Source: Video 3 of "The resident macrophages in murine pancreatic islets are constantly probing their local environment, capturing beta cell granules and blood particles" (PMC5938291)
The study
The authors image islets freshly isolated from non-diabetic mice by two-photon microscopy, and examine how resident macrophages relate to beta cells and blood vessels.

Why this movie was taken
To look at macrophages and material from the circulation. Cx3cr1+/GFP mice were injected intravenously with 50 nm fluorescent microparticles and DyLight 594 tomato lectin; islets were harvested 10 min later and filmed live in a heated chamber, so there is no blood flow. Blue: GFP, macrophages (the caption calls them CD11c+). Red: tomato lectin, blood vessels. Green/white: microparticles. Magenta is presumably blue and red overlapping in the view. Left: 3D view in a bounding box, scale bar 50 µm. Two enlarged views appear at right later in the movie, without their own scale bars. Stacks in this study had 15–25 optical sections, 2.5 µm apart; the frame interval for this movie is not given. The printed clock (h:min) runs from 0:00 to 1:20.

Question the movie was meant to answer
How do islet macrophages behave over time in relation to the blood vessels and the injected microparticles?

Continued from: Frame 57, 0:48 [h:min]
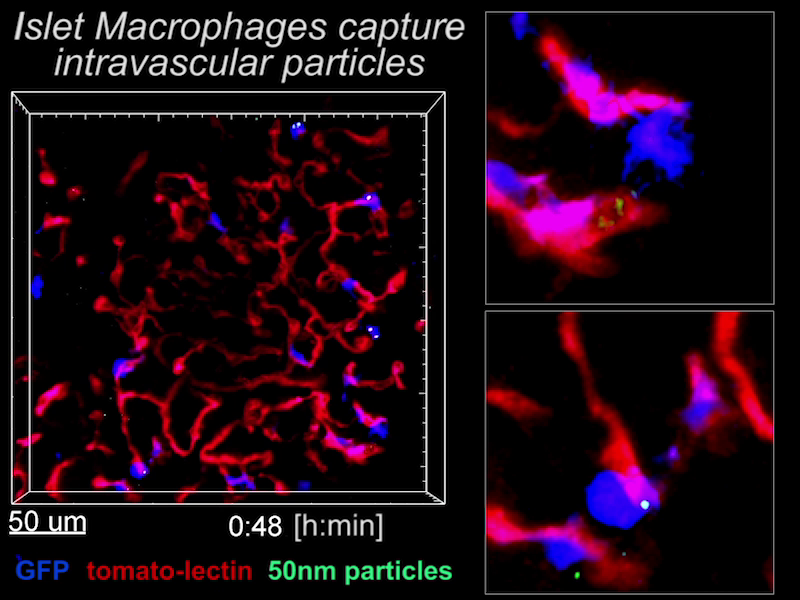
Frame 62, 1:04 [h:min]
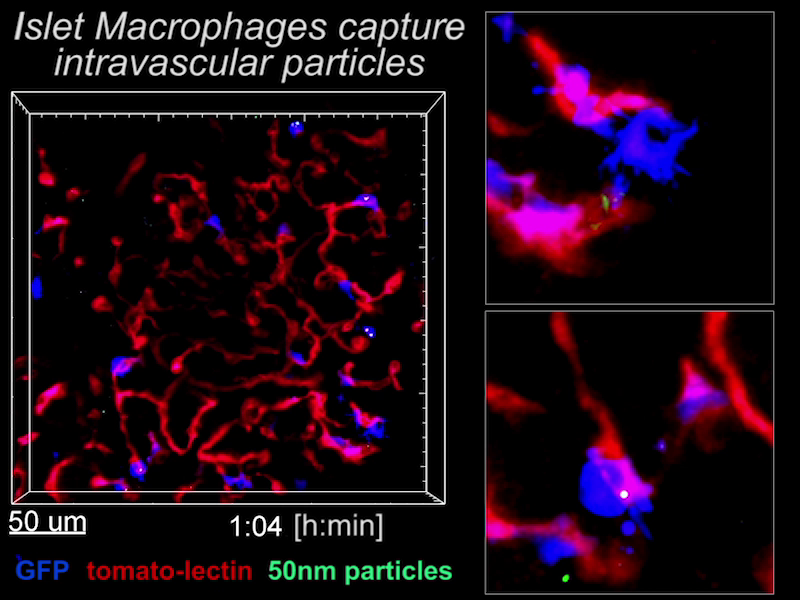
The islet-edge macrophage makes contact at the particle-bearing vessel in two steps: a thin, broken process arrives by 0:56, then thickens into a lobed foot by 1:04. That order fits a probing process being stabilised by adhesion and filled with cytoplasm. A second GFP strand, hanging from the home capillary, lengthens by 0:56 and is withdrawn by 1:04 without reaching the particles, so only some probes last. A knobbed process also persists on the far side of that capillary, suggesting a second macrophage there or a cell straddling it.

The beads condense into a bright streak while the process is still thin. A pale speck touched the tip at 0:48 and was lost; pale specks overlap the foot again once it thickens, consistent with surface attachment but not proof of uptake.

The lower-bend macrophage now sends buds and a short process from near its bead spot, so growth is not only away from the cargo. The unclaimed bead spot below another macrophage stays outside it, so proximity alone does not ensure capture.

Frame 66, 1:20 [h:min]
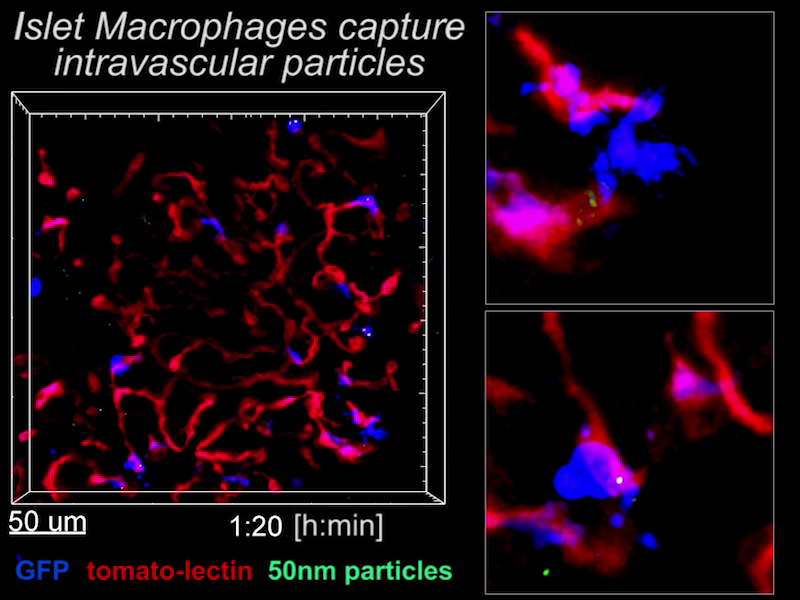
The islet-edge macrophage shifts its mass while keeping its foot at the particle-bearing vessel. Its ring-shaped body first opens into outward arms, which then merge or withdraw into a thicker body with a lobe at the home capillary. The foot goes from beaded to nearly continuous. Actin turnover at free edges, with adhesion holding the foot, would produce this. Beads regroup at its margin, and the pale overlap at 1:12 does not last, so this replay supports lasting contact more than uptake.

The lower-bend macrophage changes from rounded to angular to bilobed around a fixed bead spot, the better case for stored cargo. Its outermost GFP fragment enlarges from a dot to a lobe while apart from the body. Shed debris should not grow, so I now favour a process on an unresolved thin link, or one rising into focus, over my earlier blebs or fragments. Its neighbour's upper point extends, then loses GFP: a transient probe.

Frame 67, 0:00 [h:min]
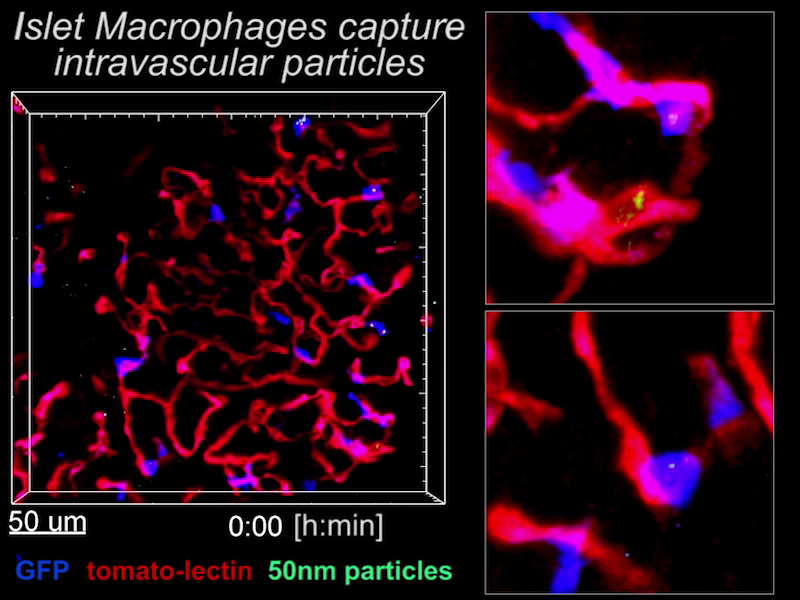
The clock has looped back again, so the macrophages have not reverted, and the start state gives another check on net change. The lower-bend macrophage has carried most of its body around its capillary: GFP bulges from one side of the lectin-labelled end at 0:00 and from the other at 1:20, beyond tissue drift. Its starting speck sits within the GFP body, away from the place where the bright spot later lies, so the two need not be the same cargo. The cell probably flows around whatever is held near the vessel.

At the islet edge, the vessel starts with a denser particle clump and more specks: less than half of that particle signal remains at 1:20. Uptake could remove beads, but lectin signal in the same view also falls by about half and a lower vessel loop nearly vanishes, so depth drift or bleaching could explain the loss. Faint GFP-lectin patches already lie beside a thin particle speck on that loop, suggesting that other macrophage processes may have reached these beads before the islet-edge cell did.

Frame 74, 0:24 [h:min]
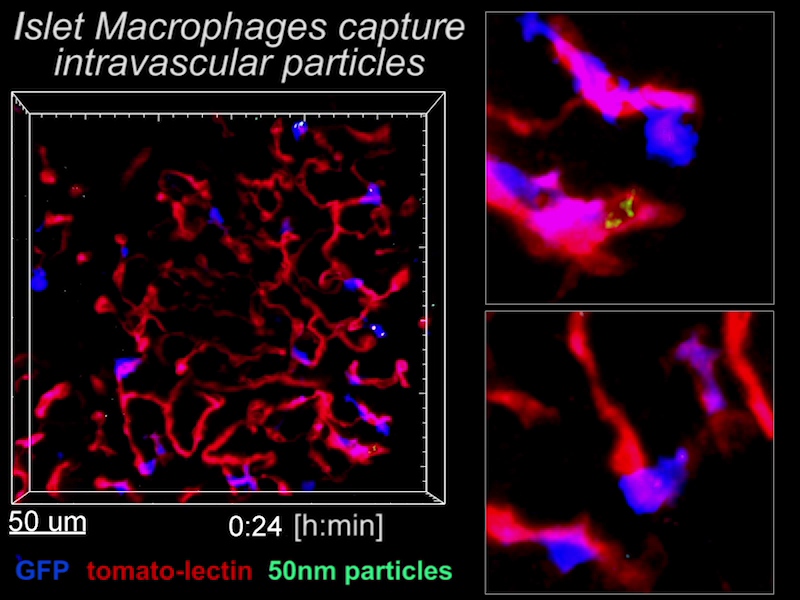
The islet-edge macrophage spreads at an increasing pace: its free body grows from roughly 20–25 to 35 µm² by 0:16, then throws out a lobe and broadens to about 70 µm² by the end of the 0:24 step, probably by actin-driven protrusion. The faint capillary bridging the two vessels fades before that lobe forms, so depth drift or bleaching better explains its loss, and it need not have guided the cell.

The specks on the lower vessel loop vanish as that loop's lectin dims, again without this macrophage arriving. The main particle clump persists and only rearranges, so these early losses need no uptake. Meanwhile GFP-lectin overlap on the particle-bearing vessel ends closer to the beads by 0:24, which makes that other macrophage, if separate, the nearest candidate to collect them.

The lower-bend macrophage already shifts its body around the capillary end while raising a point the opposite way, so its relocation begins before its spot brightens.

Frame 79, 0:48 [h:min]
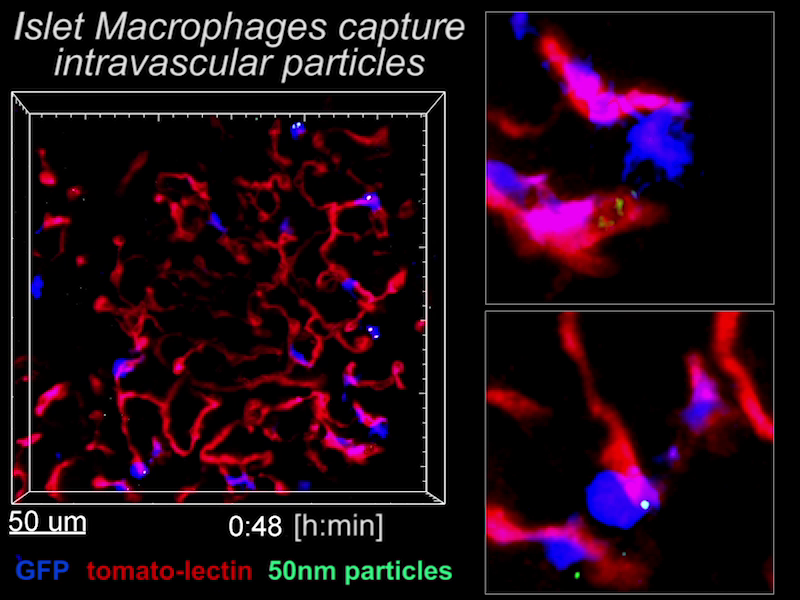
The lower-bend macrophage separates into a stationary, bead-holding part at its capillary end and a mobile lobe. Its spot brightens first, by 0:32, inside a still-rounded body; the lobe then bulges out the opposite way, and the point toward the neighbour detaches by 0:40. The withdrawing point may feed the lobe, with actomyosin contraction driving cytoplasm forward while adhesion holds the vessel side.

The unclaimed bead spot below the third macrophage appears at full brightness one step after this cell's spot, with no cell bringing it, and a distant edge macrophage's spot more than triples between 0:32 and 0:40. Three unconnected sites brightening together strengthens the case for beads rising into focus, so the brightening need not mean capture.

The neighbour drops its far arm abruptly by 0:40, leaving a lectin-positive tip with little GFP, which fits withdrawal along a capillary. The islet-edge macrophage turns spiky at the same time, and only faint fragments approach the particle clump, which largely stays on the vessel but dims.

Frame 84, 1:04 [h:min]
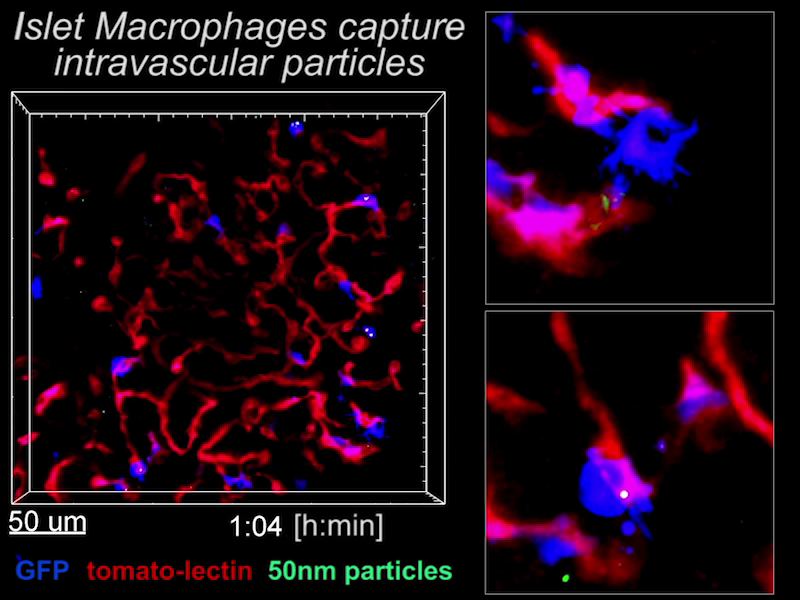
The islet-edge macrophage braces on its home capillary while probing the particle-bearing vessel. During 0:48 it spreads a broad GFP sheet along the capillary's underside. By 0:56 the sheet splits into a hanging strand and the lacy body, and by 1:04 the strand's GFP merges back. The strand therefore probably belongs to this cell, and I now doubt it needs a second macrophage. Actin-rich sheets that tear into arms, with only some stabilised, would explain this. Its free area stops growing from here, near 135 µm², so it now reshapes instead of spreading.

The foot thickens last, after the beads have already condensed beside it. A pale overlap like that on the foot at 1:04 appeared briefly at 0:48 and vanished, so such specks are weak evidence of uptake.

The lower-bend macrophage's bead spot follows its drifting capillary to within about 2 µm, so it is probably held near the vessel. Its free lobe draws in slightly as GFP-lectin overlap widens and buds emerge near the spot, suggesting that cytoplasm also flows back vesselward.

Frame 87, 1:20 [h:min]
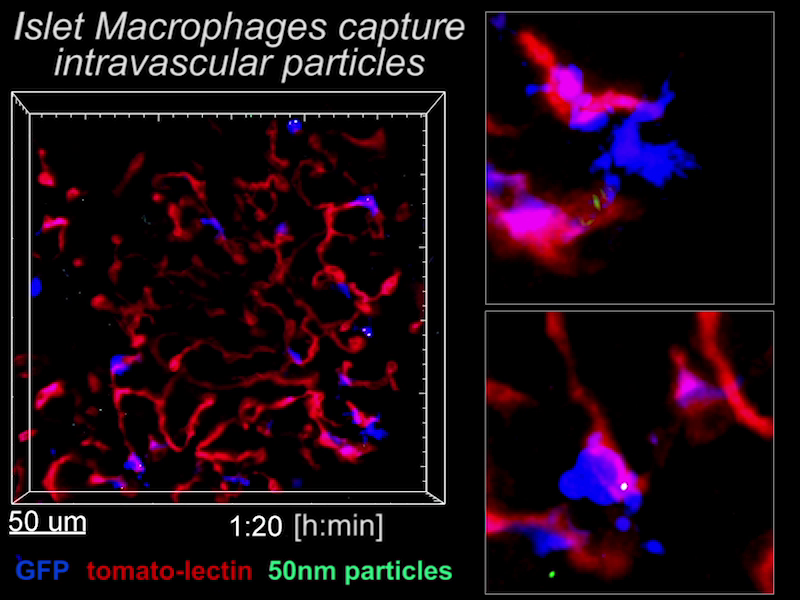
The lower-bend macrophage sends cytoplasm several ways at once while its bead spot stays beside its capillary. By 1:12 its smooth outer lobe becomes angular and a short spike appears beside the vessel; by 1:20 the spike is gone, two rounded lobes have formed and a GFP nub lies along the capillary. Local actin assembly and contraction around a held vessel side probably drive this. GFP-lectin overlap surrounds a lectin-poor oval in the body, perhaps a nucleus amid internalised lectin, or a vessel seen through the cell.

The islet-edge macrophage's ring opens by 1:12. One arm stays along the home-capillary tip to 1:20 while the body thickens and the foot remains at the beads, so the cell spans two vessels, still without clear uptake.

Bead spots dim widely: by roughly a third in the lower-bend cell and in a two-spotted macrophage, and by about three quarters in a third. The unclaimed bead outside any macrophage also loses about a third, so depth drift or bleaching probably explains much of this, and dimming need not mean loss of cargo.

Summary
Islet macrophages work as largely fixed sentinels: most hold a post at a capillary and reshape their edges, probably by actin turnover around adhesive contacts. At 0:00 the lectin-labelled capillaries thread the unlabelled endocrine cells, and several Cx3cr1-GFP macrophages already carry particle spots, so loading began before filming. Through 1:20 most stay beside their vessels; one in the upper islet moves 10–15 µm onto a capillary by 0:24, and the few that fade may have drifted out of depth.

The islet-edge macrophage starts compact under its capillary tip, spreads by 0:24, turns spiky by 0:40, sends a thin, broken process to a particle-bearing vessel by 0:56 and thickens it into a foot by 1:04. Its free projected area grows about fivefold by 0:52–0:56 and then levels off, so later changes are reshaping around a foot that remains to 1:20. Those particles were on the vessel before it arrived, and some remain there.

The lower-bend macrophage has a small speck at 0:00 that fades within minutes; a much brighter spot appears in one step by 0:32, about 5 µm away. Its body then rounds, buds and becomes lobed while the spot stays near the capillary. The later clock resets are replays, so no macrophage reversed its changes.

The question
The movie answers partly. It clearly shows macrophages staying at vessels while their edges move (0:00 against 1:20), and one extending to particle-bearing endothelium and keeping apparent contact (0:56–1:20). Particle retention is well supported in the lower-bend macrophage (0:32–1:20). Its spot dims late, as do others, but so does a bead outside any macrophage, so dimming need not mean loss.

Capture, which the on-screen title asserts, is not directly shown, although islet macrophages do engulf bacterial particles in vivo in other work (PMC8185276). At the islet edge, brief GFP-particle overlap does not last, and at 1:20 the beads lie at the foot's margin. The lower-bend spot could be new uptake or clustering, but the unattached bead and a distant cell's spot brighten in the same few minutes, so a rise into focus is at least as likely. Particle signal on the islet-edge vessel falls by more than half, but lectin there also halves. Projected overlap cannot show whether a process crosses the endothelium, and without flow, capture from moving blood cannot be tested.

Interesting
1. The islet-edge macrophage thickens its process into a lasting foot at the beads while another strand merges back. Contact with beads or endothelium may stabilise selected probes. I am confident of the foot, unsure of its trigger. Compare process lifetimes at bead-bearing and bead-free vessels, with an actin reporter and integrin blockade.

2. The lower-bend macrophage moves its cytoplasm around a bead spot that follows the drifting capillary to within about 2 µm. The cargo could sit in an anchored endosome or at a vessel contact. Confidence is moderate, limited by depth. Test with a lysosome dye, membrane label and correlative electron microscopy.

3. Detached-looking GFP pieces lie beyond that macrophage, and one enlarged by 1:20. They could be lobes on unresolved thin links, or shed fragments that might spread cargo; growth weakly favours links, but focus could mimic it. A bright membrane reporter, finer optical sections and photobleaching of the cell body would distinguish them: connected lobes should lose cytosolic GFP too.

